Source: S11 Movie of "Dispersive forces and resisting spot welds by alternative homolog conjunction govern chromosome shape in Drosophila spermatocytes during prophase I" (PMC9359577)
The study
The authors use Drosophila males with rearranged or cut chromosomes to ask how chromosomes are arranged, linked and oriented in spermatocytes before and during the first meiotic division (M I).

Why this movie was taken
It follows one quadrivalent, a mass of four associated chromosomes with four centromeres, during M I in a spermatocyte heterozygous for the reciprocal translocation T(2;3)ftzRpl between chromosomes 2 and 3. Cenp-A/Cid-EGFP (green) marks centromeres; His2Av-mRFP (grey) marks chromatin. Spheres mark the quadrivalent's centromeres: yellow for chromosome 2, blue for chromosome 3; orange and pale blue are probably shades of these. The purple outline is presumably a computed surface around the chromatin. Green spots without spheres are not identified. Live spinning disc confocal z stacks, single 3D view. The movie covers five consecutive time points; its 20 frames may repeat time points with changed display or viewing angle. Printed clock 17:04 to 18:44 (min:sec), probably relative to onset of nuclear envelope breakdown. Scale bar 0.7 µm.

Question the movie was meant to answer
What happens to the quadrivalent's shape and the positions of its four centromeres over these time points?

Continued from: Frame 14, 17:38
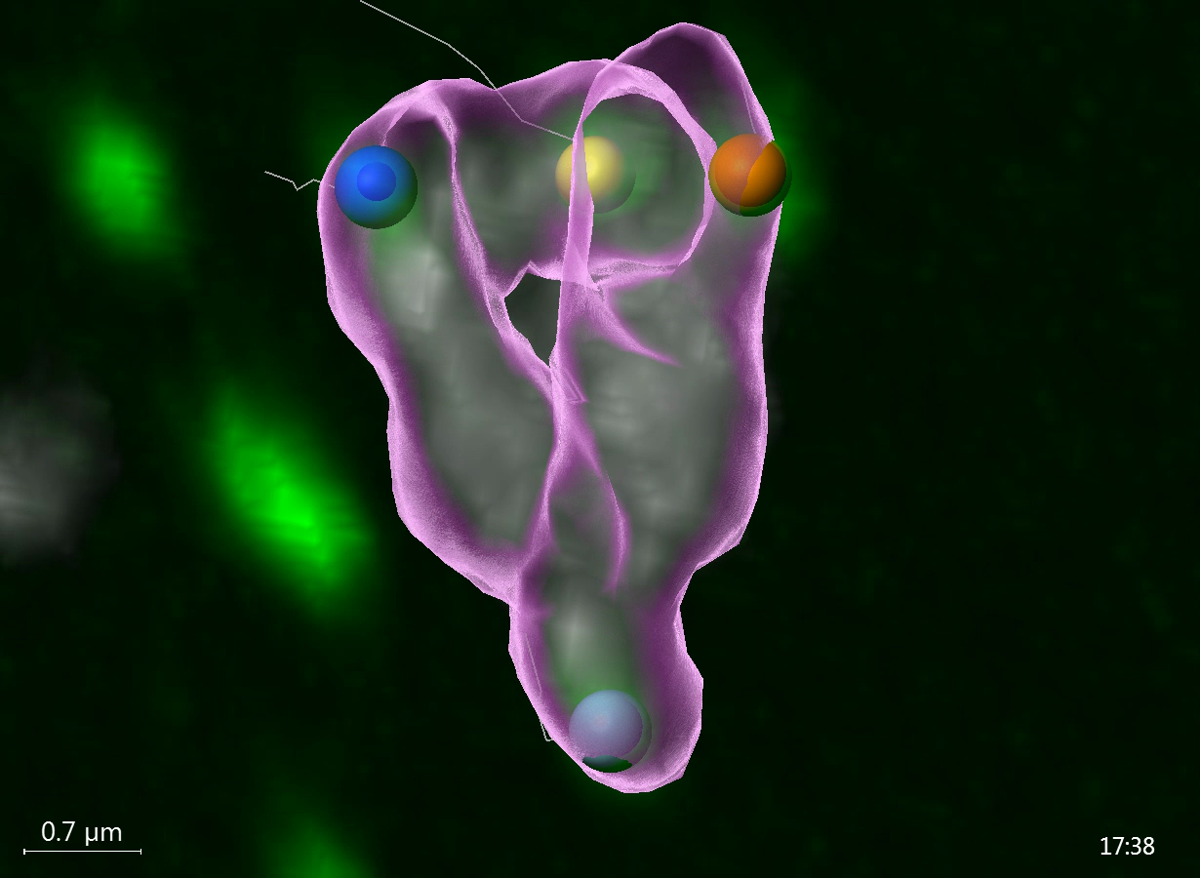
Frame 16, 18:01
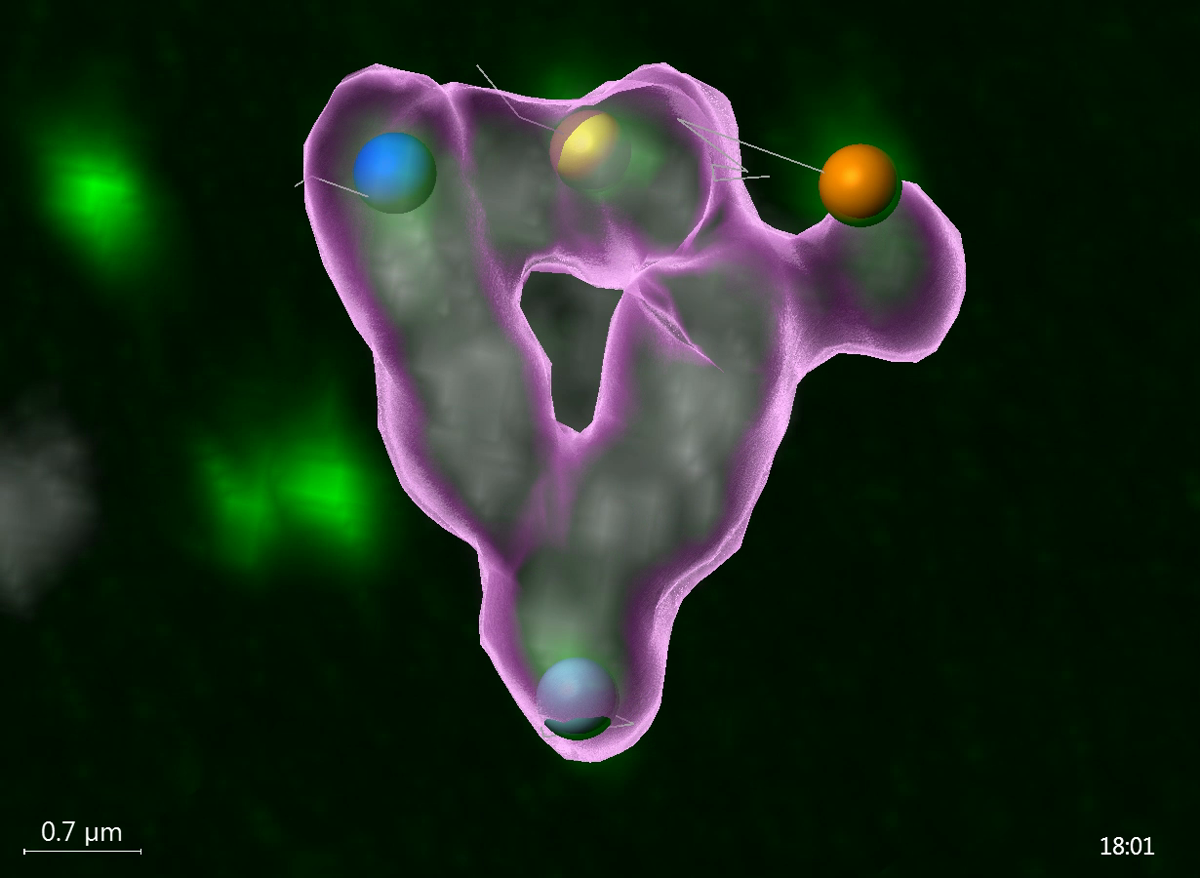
The quadrivalent begins reorienting as one chromosome 2 kinetochore is abruptly pulled sideways, probably because it has lost old microtubule attachments and gained new ones. This centromere first moves inward about 0.5 µm by 17:49, so its place at the chromatin edge was not lasting, then swings out about 1.1 µm in the next 12 seconds, at over 5 µm/min, in the range of microtubule-driven transport. Its gap from the other chromosome 2 centromere goes from about 0.9 to 0.6 to 1.7 µm. The other three centromeres move much less, so this is not drift of the whole body.

Its chromatin is drawn out as a knob. The computed surface gives the knob a broad neck, but in the unprocessed His2Av signal at the same moment the neck is thin and faint, so little chromatin joins the knob to the body. The gap between lobes widens as the body deforms, yet the mass stays linked. The centromere sits on the knob's upper edge rather than its outermost point, so some pull may run in depth.

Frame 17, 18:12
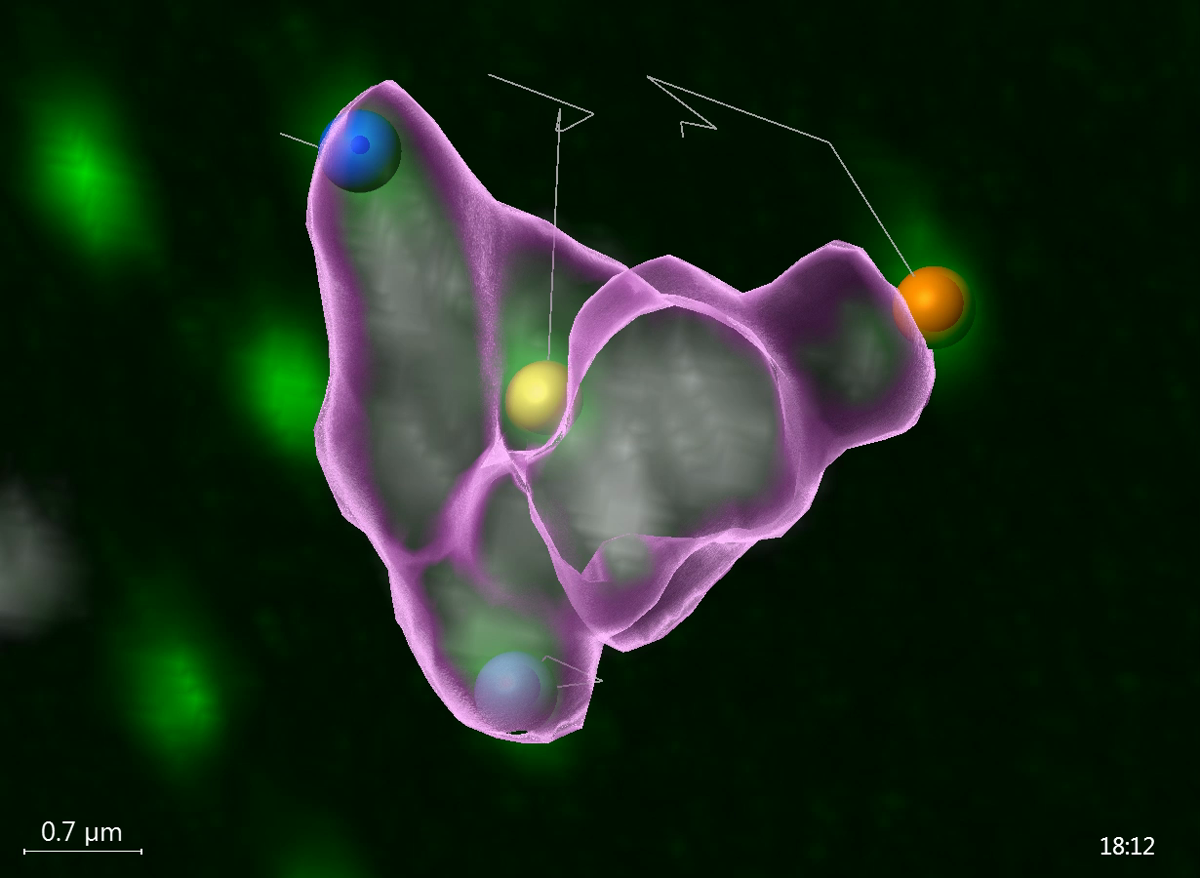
The quadrivalent breaks its three-to-one arrangement here. The second chromosome 2 centromere leaves the group and heads toward the chromosome 3 centromere at the tip, probably because its kinetochore released its old microtubules and was caught by ones from the opposite pole. It covers about 1.5–1.7 µm in 11 seconds, 8–9 µm/min, the fastest step so far, although the chromatin mass shifting about 0.4 µm the same way accounts for part of it. In other work on these spermatocytes, single kinetochores make rapid jumps that are presumably transport along microtubules (PMC5957430). Its gap from the tip centromere shrinks from about 3.3 to 1.7 µm, while the two chromosome 3 centromeres stay about 3.3 µm apart.

The first chromosome 2 centromere moves another 0.7–0.8 µm, reaching the outer end of its knob. Chromatin around the departing centromere's old site collapses inward and the gap closes, but the mass stays linked, so conjunction withstands the turn. The departing centromere is the Cid signal seen over the middle of the body in the first pass.

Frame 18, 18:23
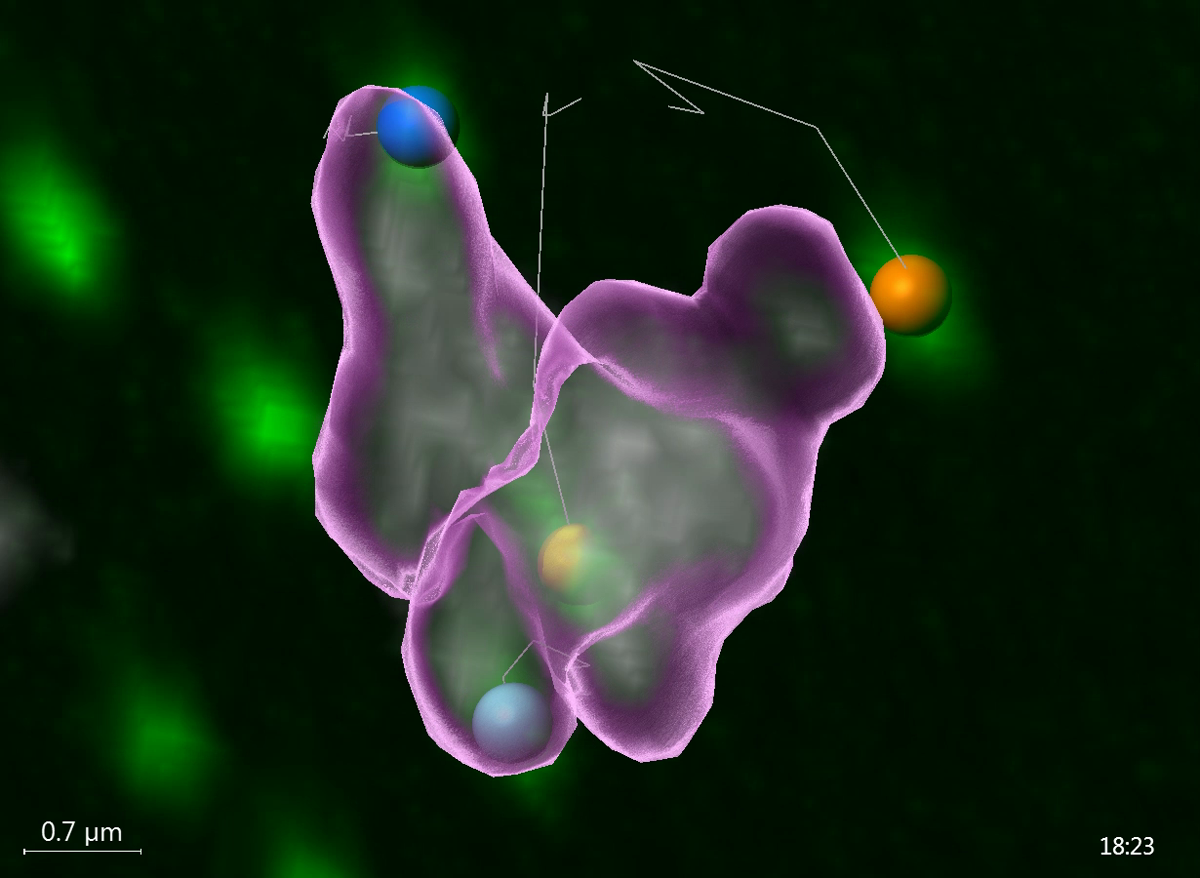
The departing chromosome 2 centromere continues toward the chromosome 3 centromere at the tip, giving a two-to-two arrangement. It travels about 0.9–1.0 µm in 11 seconds, slowing to about 5 µm/min, and its gap from the tip centromere shrinks from about 1.7 to 1.0 µm. Its kinetochore is probably still being hauled along microtubules from that side. The tip centromere shifts outward and the chromosome 3 pair spreads from about 3.3 to 3.5 µm, consistent with opposed pull.

The other chromosome 2 centromere pauses at its knob. Chromatin withdraws from the abandoned site, leaving the outer chromosome 3 centromere on a distinct arm, and a lobe grows beside the tip. Because this lobe extends beyond the arriving centromere, that kinetochore may not be what draws it out. The mass stays linked.

Homologous centromeres now lie on opposite sides, as in alternate or adjacent-1 orientation. In the ring seen before the turn, the two centromeres now sharing a side were diagonal rather than neighbours. If the linkage is unchanged, that favours alternate orientation, because in adjacent-1 the two centromeres on each side are neighbours in the ring.

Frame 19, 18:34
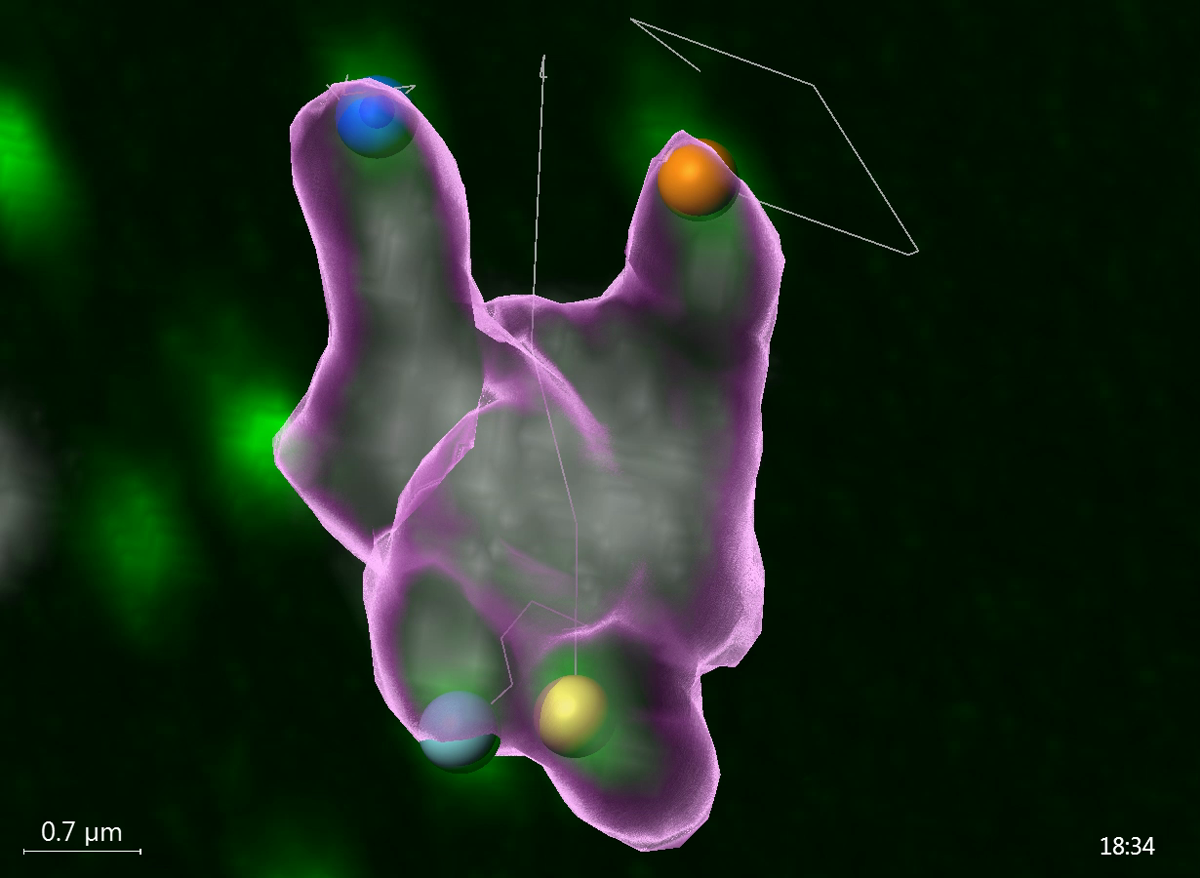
The quadrivalent completes its turn as chromosome 2 bi-orients alongside chromosome 3, probably because both chromosome 2 kinetochores are now being pulled from opposite poles. The centromere paused at the knob swings about 1.2–1.4 µm in 11 seconds, over 6 µm/min, ending about 1.9 µm from the chromosome 3 centromere on its side. Meanwhile its homolog keeps moving the other way, reaching about 0.7 µm from the tip centromere. The chromosome 2 pair thus spreads from about 2.5 to 3.2 µm, while the chromosome 3 pair stays near 3.5–3.6 µm.

The knob becomes a tapered prong with its centromere at the end, as expected under pull. Chromatin beside the tip still extends beyond the arriving centromere, so it may be a trailing arm. The central mass stays joined, so conjunction resists both opposed pulls.

The flank Cid signal still meets a small chromatin corner, so its link to this body is not settled by this frame.

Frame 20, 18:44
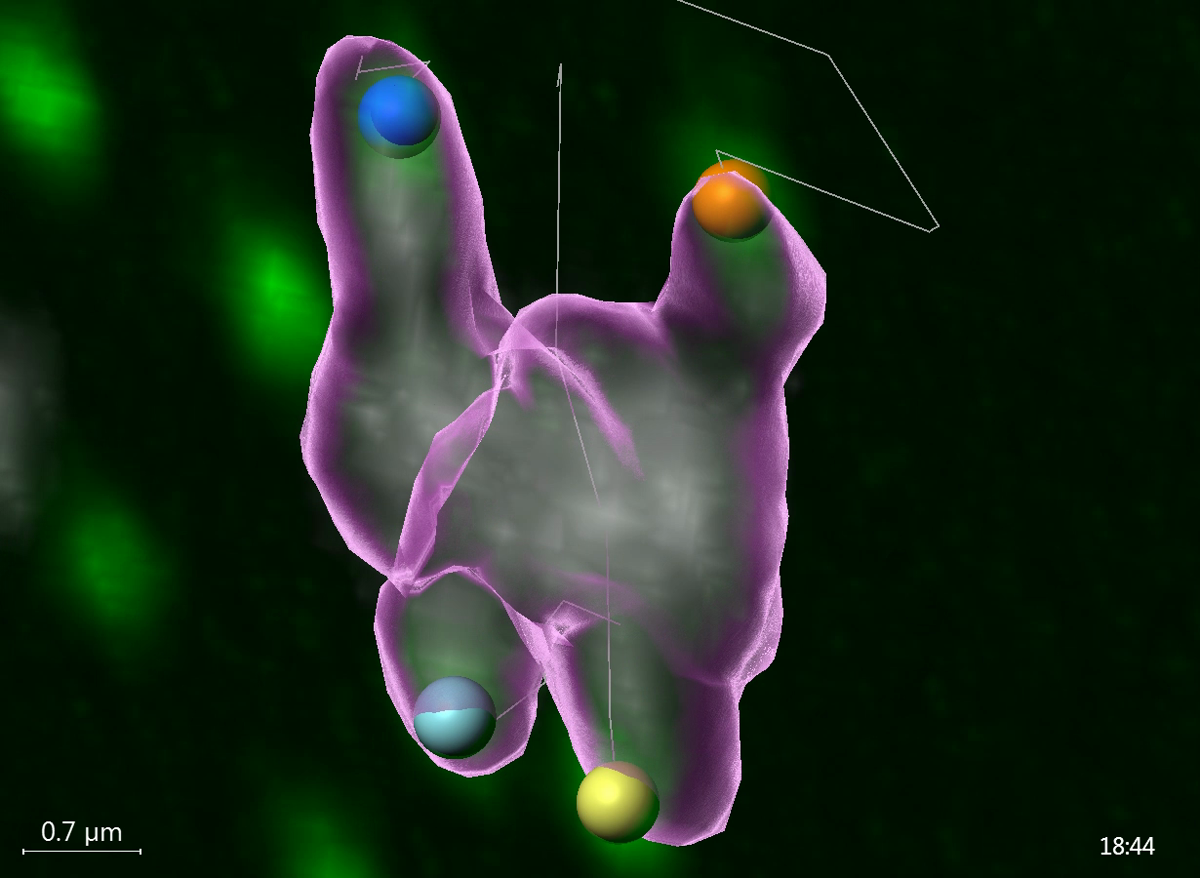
The quadrivalent settles into its two-to-two orientation as the arriving chromosome 2 centromere makes the only large move, about 0.5–0.6 µm outward in 10 seconds. At roughly 3–3.5 µm/min it is slower than before, probably because chromatin linked to its homolog now resists the pull. The other three centromeres shift about 0.3 µm or less. The chromosome 2 pair spreads from about 3.2 to 3.5 µm, matching chromosome 3, which suggests both pairs are under similar opposed pull.

This centromere now reaches the end of its lobe, and a cleft separates it from the tip chromosome 3 centromere, so each of the four centromeres occupies its own chromatin prong. The central mass stays joined. Homologs remain opposed, and the two centromeres on each side are still the ones that were diagonal in the earlier ring, so the orientation is probably alternate. That assumes the chromosomes kept their connections while the lobes overlapped, and lasting stability is untested.

The flank Cid signal slides about 0.8–1.0 µm while the chromatin corner flattens, so the corner was probably not attached to it, again favouring another chromosome.

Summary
In male *Drosophila* meiosis I, homologs are joined without crossovers, and tension between opposed kinetochores stabilizes attachments (PMC5957430). Here the translocation links four centromeres in one body. From 17:04 to 17:49 the quadrivalent sits three-to-one: both chromosome 2 centromeres and one chromosome 3 centromere face the other chromosome 3 centromere at the tapered tip. The chromosome 2 centromeres shift repeatedly, suggesting unstable attachments.

By 18:01 one chromosome 2 centromere swings sideways, drawing out a chromatin knob on a thin neck. By 18:12 the other leaves the group for the tip side at about 8–9 µm/min, probably after capture by microtubules from the opposite pole. By 18:34 the knob centromere swings back beside the outer chromosome 3 centromere. At 18:44 each centromere occupies its own chromatin prong, and both homologous pairs are about 3.4–3.6 µm apart in projection. The central mass stays joined throughout, so conjunction withstands the turn. The spindle is unlabelled, so pulling forces are inferred.

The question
The quadrivalent changes from a wedge-shaped ring with three centromeres opposite one (17:04–17:49), through a triangle with a side knob (18:12), to a four-pronged body with two centromeres on each side (18:34–18:44). The chromosome 3 centromeres remain opposed throughout. One chromosome 2 centromere crosses to the tip side, so chromosome 2 becomes opposed as well.

The movie answers the question clearly for shape and positions, best in the marked frames at 17:27, 18:12 and 18:44. What the arrangement means is less certain. The centromeres that end up sharing a side were diagonal in the earlier ring, so the final orientation is probably alternate rather than adjacent-1, if the connections held while the lobes overlapped. Pole attachment is not seen, and the movie ends before stability or segregation can be judged.

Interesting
1. The chromosome 3 centromeres stay about 3.1–3.7 µm apart while chromosome 2 reorients. Tension may therefore stabilize each kinetochore locally, even within one linked body. I am moderately confident of the difference, less of its cause. In another spermatocyte of this genotype in the study, the quadrivalent segregates three-to-one, so correction is not guaranteed. Tracking many quadrivalents with labelled microtubules, or with Aurora B inhibited, would test this.

2. The crossing centromere covers its first 1.5–1.7 µm in 11 seconds, then slows to about 5 and finally 3–3.5 µm/min as the chromosome 2 pair spreads. This could mean lateral dynein transport followed by end-on pulling against conjunction. The slowing is fairly secure, although drift of the body adds to the first step; the mechanism is a guess. Faster imaging with dynein or Spindly disrupted would test it.

3. The other chromosome 2 centromere swings out, pauses at its knob, then swings back about 1.2–1.4 µm. It may have switched from a misplaced microtubule attachment, or the body may have rotated in depth. In normal spermatocytes only about one such kinetochore reversal was seen per cell (PMC5957430). I am confident of the path, not its cause. Three-dimensional tracking with labelled spindle poles would separate these.

